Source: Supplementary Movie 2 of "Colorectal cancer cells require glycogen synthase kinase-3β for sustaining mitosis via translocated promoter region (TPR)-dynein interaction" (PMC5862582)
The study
The authors block the kinase GSK3β in human colorectal cancer cell lines, with small-molecule inhibitors or siRNA, and examine proliferation, cell division, and the proteins TPR (a nuclear pore component) and dynein (a microtubule motor).

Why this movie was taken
It follows centrosomes in living cells under GSK3β inhibition, as part of a set with mock-treated, inhibitor-treated and siRNA-treated cells. HCT116 cells stably express GFP-centrin 2 (green), a centrosome marker; here they are treated with 25 µM AR-A014418, a GSK3β inhibitor. Single green channel, one panel, laser-scanning confocal, 60x objective. Listed as 16 h, 1 frame per 3 min; imaging was done 24 and 48 h after treatment. No clock or scale bar is visible in the supplied frames.

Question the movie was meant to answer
How do the GFP-centrin 2 signals and the cell carrying them behave over time when GSK3β is inhibited?

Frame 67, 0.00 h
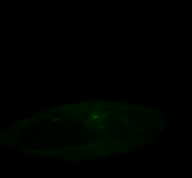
This HCT116 colorectal cancer cell carries its centrosomes as its main microtubule-organising centres, each built around centrioles. Centrin 2 sits inside the centrioles, so the GFP fusion marks them as small foci above a dim pool of unbound protein in the cytoplasm. A cycling cell normally has two centrioles in G1 and four after duplication in S phase; before mitosis the two pairs separate along the nuclear envelope, helped by dynein and kinesin motors, and become the spindle poles. GSK3β phosphorylates many microtubule-associated proteins, and the study links it to dynein and the nuclear pore protein TPR. With the kinase inhibited, the movie asks whether centriolar foci keep a normal number and position, and whether the cell divides properly.

The cell is now most likely in interphase: it is flat, elongated and spread, and a large oval area low in GFP is probably the nucleus. The strongest centrin focus lies at one end of that area, a weaker one lies well apart along its upper edge, and a fainter signal sits below the strong focus. Separated centrosomes, as in G2, would fit, but so would extra centrin foci. A second, less distinct dark area beyond the strong focus leaves open a lobed or second nucleus. One frame cannot tell these apart, nor show a drug effect.

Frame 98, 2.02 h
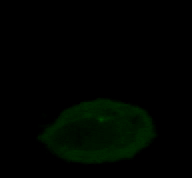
The cell is pulling in its ends and becoming compact while still in interphase or, at the latest, prophase: the GFP-poor nucleus keeps its sharp edge and about half the cytoplasmic GFP level, so there is no sign of nuclear envelope breakdown. Its long tapered end has retracted, shortening the cell by roughly a third. The cytoplasmic GFP-centrin pool is not accumulating: the first two frames were simply recorded dim, and from 0.13 h the signal falls slowly by about a third, probably through bleaching. Bright blebs sat on the blunt end from about 1.0 to 1.6 h, joined at 1.37 h by one at the other end, and were gone by 1.70 h. Such blebs form where actomyosin pressure pushes membrane off a weakened cortex, and could reflect adhesion loss before mitosis or stress from the inhibitor.

The main centrin signal stayed beside the nucleus, at times resolving into a close pair, as expected for neighbouring centrioles. Weaker foci recurred on both sides of it, giving four at 1.76 h, which a normal duplicated set allows. The foci have not moved to opposite sides of the nucleus, which weakens the earlier suggestion of separated G2 centrosomes. The possible second nucleus remains undecided: a ring-like structure and later a small GFP-poor patch lie in that end of the cell, either a vacuole or a nuclear lobe.

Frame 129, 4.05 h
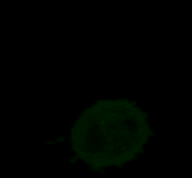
The cell has rounded up while its nucleus still excludes GFP, so this looks like rounding in interphase or, at the latest, prophase, through adhesion loss or stress, rather than established mitosis. Over two hours its length fell from about 1.8 to 1.3 times its width, leaving thin GFP-filled strands at its former pointed end that look like retraction fibres, which anchor rounded cells to old adhesion sites. Short blebs or folds, most prominent around 3.4 h, fit strong cortical contraction. The GFP-poor nuclear area shrank to about a third of its size but held a steady half of the cytoplasmic GFP level, whereas nuclear envelope breakdown would let GFP mix in. The nucleus may have rounded up with the cell or been cut at another level; no aligned plate is evident. A second, smaller GFP-poor patch on the far side, clear from about 2.5 h, could be a vacuole or nuclear lobe.

By 2.94 to 3.0 h the main centrin signal had resolved into two neighbouring foci, with one or two weaker ones apart, within a normal set of four. At 3.4 h two foci lay about a quarter to a third of the cell width apart, and from 3.46 h about a sixth, always on one side of the nucleus. By 4.05 h they had almost vanished, most likely carried out of focus as the cell grew taller. Neither extra centrioles nor a bipolar spindle can be established.

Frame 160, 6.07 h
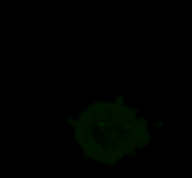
The cell stays rounded and contractile for another two hours without dividing: no cleavage furrow or separated chromosome masses appear. Blebs keep bulging at changing sites, so the cortex remains under actomyosin pressure. The smooth oval area excluding GFP, clear from 4.1 h to the end, still holds about half the cytoplasmic GFP level and looks like an enclosed nucleus rather than a metaphase plate. In the study's mock-treated movie, the nucleus loses its contrast within a few frames as the cell rounds, and the cell cleaves some 30 frames later. By that standard this is rounding with the nucleus still closed, from stress or lost adhesion, more than a mitotic delay. The nuclear area narrows by about a quarter to a third by 6.07 h, through nuclear rotation, shrinkage, a different focal level or chromatin condensation.

At 4.7 h three centrin foci spread along and beyond one side of this area; at 5.75 h two lie close together at its end, then one weak focus remains. Three is within the normal four after duplication. The foci do not flank the GFP-poor area as spindle poles would, although poles out of focus cannot be excluded. One mock cell is too little to settle the inhibitor's role.

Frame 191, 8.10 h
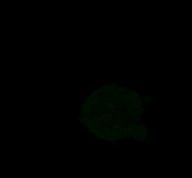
The cell remains round and undivided, so it has now been rounded for at least four hours with no furrow or separating chromosome masses visible. Its cortex kept blebbing through 7.31 h and 7.64 h, was nearly smooth only briefly, as at 7.77 h, and pushed out one broad lobe by 8.10 h, so cortical weakening or uneven actomyosin tension continues.

The GFP-poor nuclear area fades gradually. It stayed distinct until about 6.7 h, then gave way to smaller, weaker dark patches around a central centrin focus, and by 8.10 h no distinct nucleus remains. Nuclear envelope breakdown, which lets GFP mix through the cell, could account for this, but it usually fills the nucleus within minutes. Slow nuclear shrinkage, bleaching or a shifted focal plane fit the gradual loss at least as well.

Two centrin foci were visible at 6.86 h and again at 7.18 to 7.38 h, about a fifth to a quarter of the cell diameter apart. One of them, bright and close to the cell centre, then dominated from 7.31 to 7.84 h. The cell therefore holds at least two separated centrosomes or centrioles, but they lie too close together, and too much to one side, to establish a bipolar spindle.

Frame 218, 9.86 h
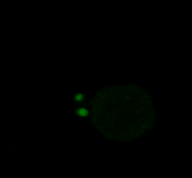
The cell is still rounded and undivided, about six hours after rounding up, with no furrow or separating chromosome masses. Its cortex cycles between calm and blebbing: the lobe seen at 8.10 h had retracted by 8.36 h, new blebs bulged at shifting sites from 8.49 to 9.27 h, and the outline was nearly smooth again by 9.53 h. Blebs that retract suggest the cell can still rebuild its actomyosin cortex, which argues against completed cell death.

At 9.86 h two bright bodies lie just outside the cell, absent at 9.80 h. They are several times larger and far brighter than the centrin foci, so they are unlikely to be its centrosomes or separated spindle poles. They are probably drifting debris, fragments of a dying cell or parts of another cell entering the plane; shedding by this cell is possible, but no release is visible.

Inside, one small centrin focus recurs in nearly the same place from 8.88 to 9.86 h, and a second, less compact signal lies near the opposite cortex from 9.14 to 9.80 h, roughly half a cell diameter away. Two separated centrosomes would fit. A darker patch at 8.36 h could be nucleus or chromatin. Neither a spindle nor mitotic arrest is established.

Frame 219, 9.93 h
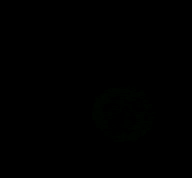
The cell stays round and undivided over these four minutes, at nearly the same place and size, with no furrow or large bleb. The two bright bodies beside it can no longer be seen and did not visibly enter the cell. Such quick loss supports loose debris or fragments that drifted away or left focus, and further weakens any reading of them as centrosomes or spindle poles.

The cell's GFP-centrin signal also falls to about a seventh, leaving a weak, uneven peripheral rim around a poorer interior. This is most likely a recording dropout rather than biology: single frames went fully black at 5.82 and 7.44 h, others were dim, and each time the cell came back unchanged. Protein turnover would be too slow for such a drop, and the unchanged outline gives no support to membrane rupture.

The rim is therefore weak evidence for a nucleus or chromatin inside, because the signal is at the detection floor. The faint centrin focus is no longer detectable, which does not show that the centrioles are lost.

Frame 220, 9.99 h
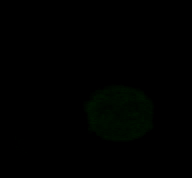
The cell has kept its membrane and its unbound GFP-centrin: the cytoplasmic signal returns fully to its level of 9.86 h within about four minutes, far too fast for new GFP to be made and mature. Leaked protein would not return, so membrane rupture is excluded and the dimming was a one-frame recording dropout.

The cell remains round and undivided, with no furrow. A small bulge on the side where the bright bodies lay suggests that the actomyosin cortex is still blebbing, although the previous signal was too weak to show whether it is new. The bodies themselves have not returned. Weak GFP now extends across the interior, so the hollow rim seen before was not a real clearing of the cytoplasm. No nucleus or chromosome mass can be outlined, and no compact centrin focus stands out from the faint mottling, so centrosome number and spindle state remain unknown.

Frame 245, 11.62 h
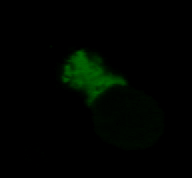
A second, much brighter GFP-centrin structure now lies against the round cell, most likely a neighbouring cell that has come into the focal plane. Its concave edge fits the round cell's surface, and the sharp step in signal argues against one shared cytoplasm, where unbound GFP-centrin would even out. It first showed between 10.38 and 10.84 h as bright points joined to the round cell by a faint bridge, visible in some frames and absent in those between. Cells do not come and go within four minutes, so the focal level was probably jumping. A thin crescent then hugged the round cell from 11.36 h. The ragged far edge suggests protrusions or blebs; a dying cell remains possible, and contact does not prove engulfment.

This is not evidence of division: the round cell keeps its size and shows no furrow. Small bulges at 10.38 and 10.84 h suggest that its cortex can still bleb. One faint centrin focus stays near its centre in many frames from 10.38 to 11.30 h, and at 11.04 h two others, one of them bright, lie toward the far cortex about a fifth of the cell diameter apart. The cell therefore probably has at least three separate foci, within a normal set of four.

The bright bodies at 9.86 h, which I called debris, may have been tips of this neighbour.

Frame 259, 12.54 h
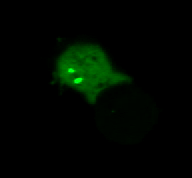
The second structure is now clearly a separate, probably living cell with its own centrosomes, which makes the dying cell suggested in my last note less likely. At 11.95, 12.47 and 12.54 h it shows a broad body with two bright centrin foci at the same spacing, so they are not moving apart as separating spindle poles would. They could be two centrosomes or two loosely linked centrioles; the larger, elongated focus may be an unresolved pair. In most frames between, the foci vanish and the body looks ragged and dim, but at 12.28 h the body and elongated focus return for one frame, as expected if another level of the cell is usually in focus. Fine processes extending from its free side at 12.15 to 12.41 h could be filopodia or retraction fibres, while its opposite side keeps cupping the round cell.

The round cell is still undivided, some eight and a half hours after rounding. One faint centrin focus recurs on the side near the neighbour. A second, still fainter, lies about a third of the cell diameter from it at 11.95 and 12.41 h. Two centrosomes would fit, but no spindle can be established.

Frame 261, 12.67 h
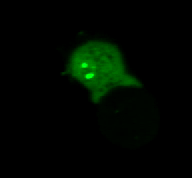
The neighbouring cell is shifting bodily around the round cell. Its body and centrin foci move together by about a quarter of its width in eight minutes, while the edge cupping the round cell stays in contact. The round cell moves much less, so this is probably the neighbour rolling or creeping over it rather than drift of the whole field.

The neighbour's two bright centrin foci keep their spacing, with no sign of spindle-pole separation. A small third focus appears beside the upper one at 12.60 h and dims by 12.67 h, probably a centriole crossing the focal plane. Even if the elongated focus is a pair, four centrioles would be normal after duplication.

The round cell remains undivided, but a second, very faint focus appears across the cell from the known one in both later frames, about half a cell diameter away. Separated centrosomes or spindle poles would fit, but this signal is close to background.

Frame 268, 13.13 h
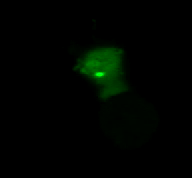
The neighbouring cell holds more GFP-centrin foci than one normal duplicated centrosome set would give, which corrects my last note's view that four centrioles could account for it. At 12.73 and 12.80 h one level shows four weaker foci apart from the upper bright one: beside it, near the far cortex, at the left flank and in the tip touching the round cell. Most reappear at 13.00 h in similar places, joined by another against the free cortex, so with the elongated focus there are at least seven. They are stable structures, although the picture changes between frames as the focal level shifts. They could be extra centrioles, but overexpressed tagged centrin can itself produce additional foci or procentrioles (PMC3698172), and the focus in the tip is an unusual place for a centrosome. Neither reading can be pinned on GSK3β inhibition.

The two bright foci kept their spacing to 13.06 h, so no spindle poles are separating. By 13.13 h the body looks smaller and ragged, probably mostly another level, though real retraction is possible. The round cell remains undivided; its faint second focus has not recurred, weakening the spindle-pole idea.

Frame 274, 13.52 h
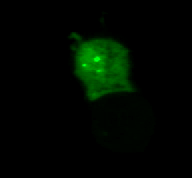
The neighbouring cell has not retracted: by 13.52 h its full, broad body is back, so the ragged shape in my last note was mostly a different optical level. Its edge still cups the round cell, and the detached-looking spots off its free side now resolve into a hooked process, probably a filopodium or retraction fibre.

Its centrin foci lie at different depths. The elongated focus stays bright to 13.45 h while the upper one is blurred; then the upper focus sharpens, the contact-tip focus appears briefly, and by 13.52 h a left-flank focus is clear as the elongated one fades. At least four foci therefore recur in familiar places, supporting stable structures, but not deciding between extra centrioles and GFP-centrin aggregates. The two main foci keep their spacing, so no spindle poles are visibly separating.

The round cell remains undivided about nine and a half hours after rounding. One faint focus recurs on the same side at 13.32 and 13.52 h, without a partner, so no spindle is evident.

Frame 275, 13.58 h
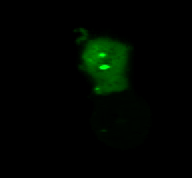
The neighbouring cell is still shifting against the round cell as a unit, carrying its centrin structures along. In about four minutes its two main foci move roughly a tenth of the cell's width in the same direction and keep their spacing, so nothing suggests spindle poles separating. The hooked process travels the same way, but bends more, as a flexible filopodium or retraction fibre could.

The elongated focus is bright again, so its fading at 13.52 h was optical rather than loss of centrin. The left-flank focus is now only a blur, while the contact-tip focus is sharp. Its return in the same corner supports a stable structure, centriole or aggregate. The body looks narrower and its contact edge flatter, from either a different level or slight retraction of its corners.

The round cell remains undivided. Its known focus persists, and a very faint second signal lies nearer its centre, too close to background to indicate a spindle.

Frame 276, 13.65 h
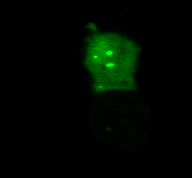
The neighbouring cell is pivoting against the round cell, its free part moving further than its contact side. In about four minutes its upper, elongated and left-flank foci shift together by roughly a seventh of the cell's width, while the contact-tip focus moves only about half as far. Adhesion at the contact probably holds that side back. The body and contact edge are broad again, so the narrowing at 13.58 h was not lasting retraction. The hooked process now appears as a short blade joined to the body, supporting a flexible cell extension.

Four centrin foci are now distinct at one level. Four centrioles would be normal after duplication, but wide scatter and a possibly paired elongated focus keep extra centrioles or GFP-centrin aggregates open. The two main foci keep their spacing. Small GFP-poor spots near the contact edge are probably vacuoles.

The round cell remains undivided. Its single focus moves inward although its outline barely shifts, through centrosome movement, cell rotation or a new focal level.

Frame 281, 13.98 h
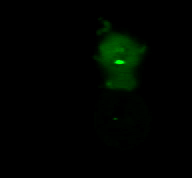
The neighbouring cell's centrin structures form a stable array through its depth. At 13.78 h another level shows a focus near its free cortex, a small one beside the upper focus and a bright one at the waist above the contact. The cortical one sits where the second cortical focus of 13.00 h should lie after the cell's turn. By 13.84 h the usual four foci are back. Together they make at least seven and probably eight, more than one duplicated set, so my last note's allowance for four fits one level only. Extra centrioles and GFP-centrin aggregates remain open. After a brief swing back at 13.71 h the cell shifts sideways by about a fifth of its width while its two main foci keep their spacing, so no spindle poles are separating. At 13.98 h only the elongated focus stays sharp; the narrower body and more visible processes probably reflect a different level.

The round cell remains undivided, about ten hours after rounding. Its single focus ends about a fifth of the cell diameter closer to the contact, but most of that step, between 13.71 and 13.84 h, is shared by the cell outline and by the neighbour, so both cells or the whole field moved together. Only a small inward shift belongs to the focus itself, too little to show centrosome transport. No partner is visible.

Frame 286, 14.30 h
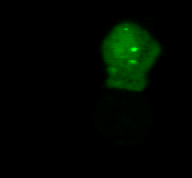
The neighbouring cell keeps pivoting on its contact with the round cell, in a sudden step rather than a steady creep. Its two main centrin foci barely move sideways until 14.24 h, then shift by about a sixth of the cell's width within four minutes while the round cell stays put; the free end travels furthest and the contact corner least, so adhesion probably still restrains that side. Their spacing stays constant, giving no sign of spindle-pole separation. The focus near the free cortex shows at 14.17 and 14.30 h, while the flank and contact-tip foci are sharp at 14.11 and 14.24 h, and the waist focus returns faintly at 14.30 h. This alternation supports at least seven stable structures at different depths, either extra centrioles or GFP-centrin aggregates. Brighter, diffuse GFP beside the main foci may be thicker cytoplasm.

The round cell remains undivided. Its single focus recurs until 14.17 h, now about a tenth of the cell diameter farther from the contact. Such small back-and-forth shifts look like wandering or slight cell rotation rather than directed transport.

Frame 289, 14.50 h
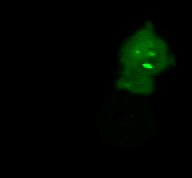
The round cell shows three separate centrin foci at one level, so the single focus I followed in recent notes was only part of its set. At 14.37 h three small foci form a near-equal triangle, each about a third of the cell's diameter from the others. One remains at 14.43 h, and another is back near its place at 14.50 h, so at least two are unlikely to be noise. A multipolar spindle, or centrioles that separated during a long mitotic arrest, would fit. GFP-centrin aggregates are also possible, and without a chromosome signal mitosis is unproven. The cell remains undivided after about ten and a half hours.

The neighbour keeps swinging around its contact: its two main foci move about a quarter to a third of the cell's width, mostly after 14.37 h, and keep their spacing. The focus at its waist brightens by 14.43 h; then the elongated and flank foci take over by 14.50 h, probably as the optical level changes. The waist above its contact foot was already present, so it is not a new cleavage furrow.

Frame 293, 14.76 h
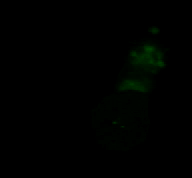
The round cell's centrin foci are mobile, which weakens the fixed multipolar spindle suggested in my last note. One focus reappears at 14.63 h close to where one lay at 14.43 h, and at 14.69 h it is joined by a second about a quarter of the cell's diameter away. By 14.76 h the gap is little more than half that, while the cell outline hardly shifts. If these are two corners of the triangle seen at 14.37 h, then a third of a diameter apart, they have been drawing together in steps. Loosely tethered centrioles carried by motors or cytoplasmic flow, or an unstable spindle, could do this, although different foci may have entered the optical plane. The cell remains undivided after about 10.7 h.

The neighbour has largely paused its swing, with its elongated focus only wobbling until 14.69 h. A bright focus then sharpens at its waist while the flank focus is visible elsewhere, so the two are distinct structures; this is the waist focus of 14.43 h again. At 14.76 h its body looks dim and patchy with a detached spot. Sudden rupture is possible, but similar episodes reversed, so another optical level through blebs and processes is likelier.

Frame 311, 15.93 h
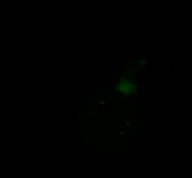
The round cell holds its centrin foci in two well-separated groups, about twelve hours after rounding and still without a furrow. One focus stays in nearly the same place near the neighbour from 15.09 to 15.93 h, although it is out of view at 15.54 h, so it is probably anchored rather than drifting. A second focus lay about a third of the cell diameter from it at 15.28 and 15.41 h. At 15.87 and 15.93 h two foci appear on the opposite side, about half a cell diameter from the anchored one and a fifth to a quarter from each other. This looks more like two opposed groups than the triangle at 14.37 h: a bipolar spindle with one loosened centriole pair would fit, as would an unbalanced multipolar one. Three foci are within a normal set of four, and without chromosomes visible, mitotic arrest remains unproven.

The neighbour's body signal begins to return at 14.89 h and at 15.28 h the whole body is back, with separate foci in the body, at the waist and at the contact, arguing against the rupture I considered. It then fades to a narrow patch at the contact and one weak focus, through retraction or movement out of focus.

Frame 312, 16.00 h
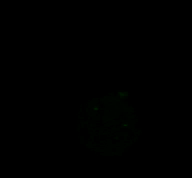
The round cell keeps its centrin foci in two separated groups to the end of the recording, which makes a chance picture from a single focal level less likely. All three foci reappear in nearly the same arrangement, although one of the closer two is now very faint. The single focus stays about half a cell diameter from the pair, while the gap within the pair widens by roughly a third. They shift in the same direction as the outline, so most of the movement is probably the whole cell drifting or turning. Anchored spindle poles, one with loosened centrioles, would fit, but so would separated interphase centrosomes or GFP-centrin aggregates.

The neighbour has lost almost all visible signal within four minutes, leaving a small patch at the contact. The round cell's foci stay visible, so general dimming is not enough; a focal change or retraction is likelier, though rupture remains possible.

The round cell ends undivided after about twelve hours. A mitotic delay is possible, but the nucleus stayed closed to GFP for hours after rounding, so rounding outside mitosis is at least as likely. Without chromosomes, neither this nor a GSK3β effect is shown.

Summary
Centrosomes, built around centrioles, organise microtubules and normally form the two spindle poles. GFP-centrin 2 marks centrioles above a dim unbound cytoplasmic pool. At 0.00 h the followed HCT116 cell was flat, with a GFP-poor nucleus and its strongest centrin focus beside it. It retracted its ends by about 2 h and rounded up by about 4 h, while the nucleus kept excluding GFP until about 6.5 h and then faded gradually. It stayed round to 16.00 h, showing no furrow or separated chromosome masses. Its cortex cycled between blebbing and calm until at least 10.84 h, consistent with active actomyosin. One-frame dropouts (black at 5.82 and 7.44 h, dim at 9.93 h) changed nothing in the cell. Centrin foci came and went with focal level: two were often visible from 6.86 h, three formed a triangle at 14.37 h, and two separated groups were present from 15.87 to 16.00 h.

A brighter neighbour first showed from 10.38 h, came fully into view at 11.62 h, cupped the round cell and pivoted against it, carrying at least seven centrin structures, before nearly vanishing by 16.00 h. Its fate is unknown.

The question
The movie answers this partly. The opening card reads Movie 2, so this is the AR-A014418 movie. It shows a cell carrying GFP-centrin 2 round up (2.02–4.05 h) and remain undivided for about twelve hours, while its foci go from a main signal beside the nucleus to separated, partly mobile groups. At most about four foci were visible together (1.76 and 2.94 h), so centriole amplification in this cell is not shown. A neighbour held at least seven (12.73–14.43 h), which could be extra centrioles or foci induced by tagged centrin itself (PMC3698172). The mock-treated movie shows what an ordinary division looks like: the nucleus loses its contrast as the cell rounds, and it cleaves some 30 frames later. Here the nucleus stayed closed for hours after rounding, so rounding without mitosis is at least as likely as mitotic delay. In another colorectal line AR-A014418 lengthened mitotic timing from about 25 to 93 minutes on average, 268 at most (PMC1976608), well short of this. With one cell on each side, nothing can be firmly attributed to GSK3β inhibition. The file holds 246 recorded frames; at the stated 3 minutes each they span about 12 h, so durations here may be about a quarter too long.

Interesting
First, the round cell stayed intact while blebs formed and retracted for hours, at first around a closed nucleus. This could be stress-induced rounding, or a late mitotic entry followed by arrest; I am confident of the behaviour, not the cause. Histone-mCherry, cyclin B1 and a viability dye, with and without inhibitor, would separate them.

Second, its centrin foci changed spacing, from a third of the cell diameter at 14.37 h to a quarter at 14.69 h and about a seventh at 14.76 h, yet later formed stable groups. Centrioles may have lost cohesion or a spindle may have reorganised. Confidence is low because focal level changed; z-stacks with SiR-tubulin and pericentrin or CEP135 staining, plus dynein perturbation, would test this.

Third, the neighbour cupped and pivoted around the round cell; the line joining its two main foci turned by about 50 degrees from 12.54 to 14.50 h while their spacing hardly changed. Adhesion probably restrained the contact side; early cell-in-cell engulfment is only a guess, since no enclosure was seen. I am fairly sure of the pivoting. Membrane and E-cadherin markers, volume imaging and ROCK inhibition would test this.

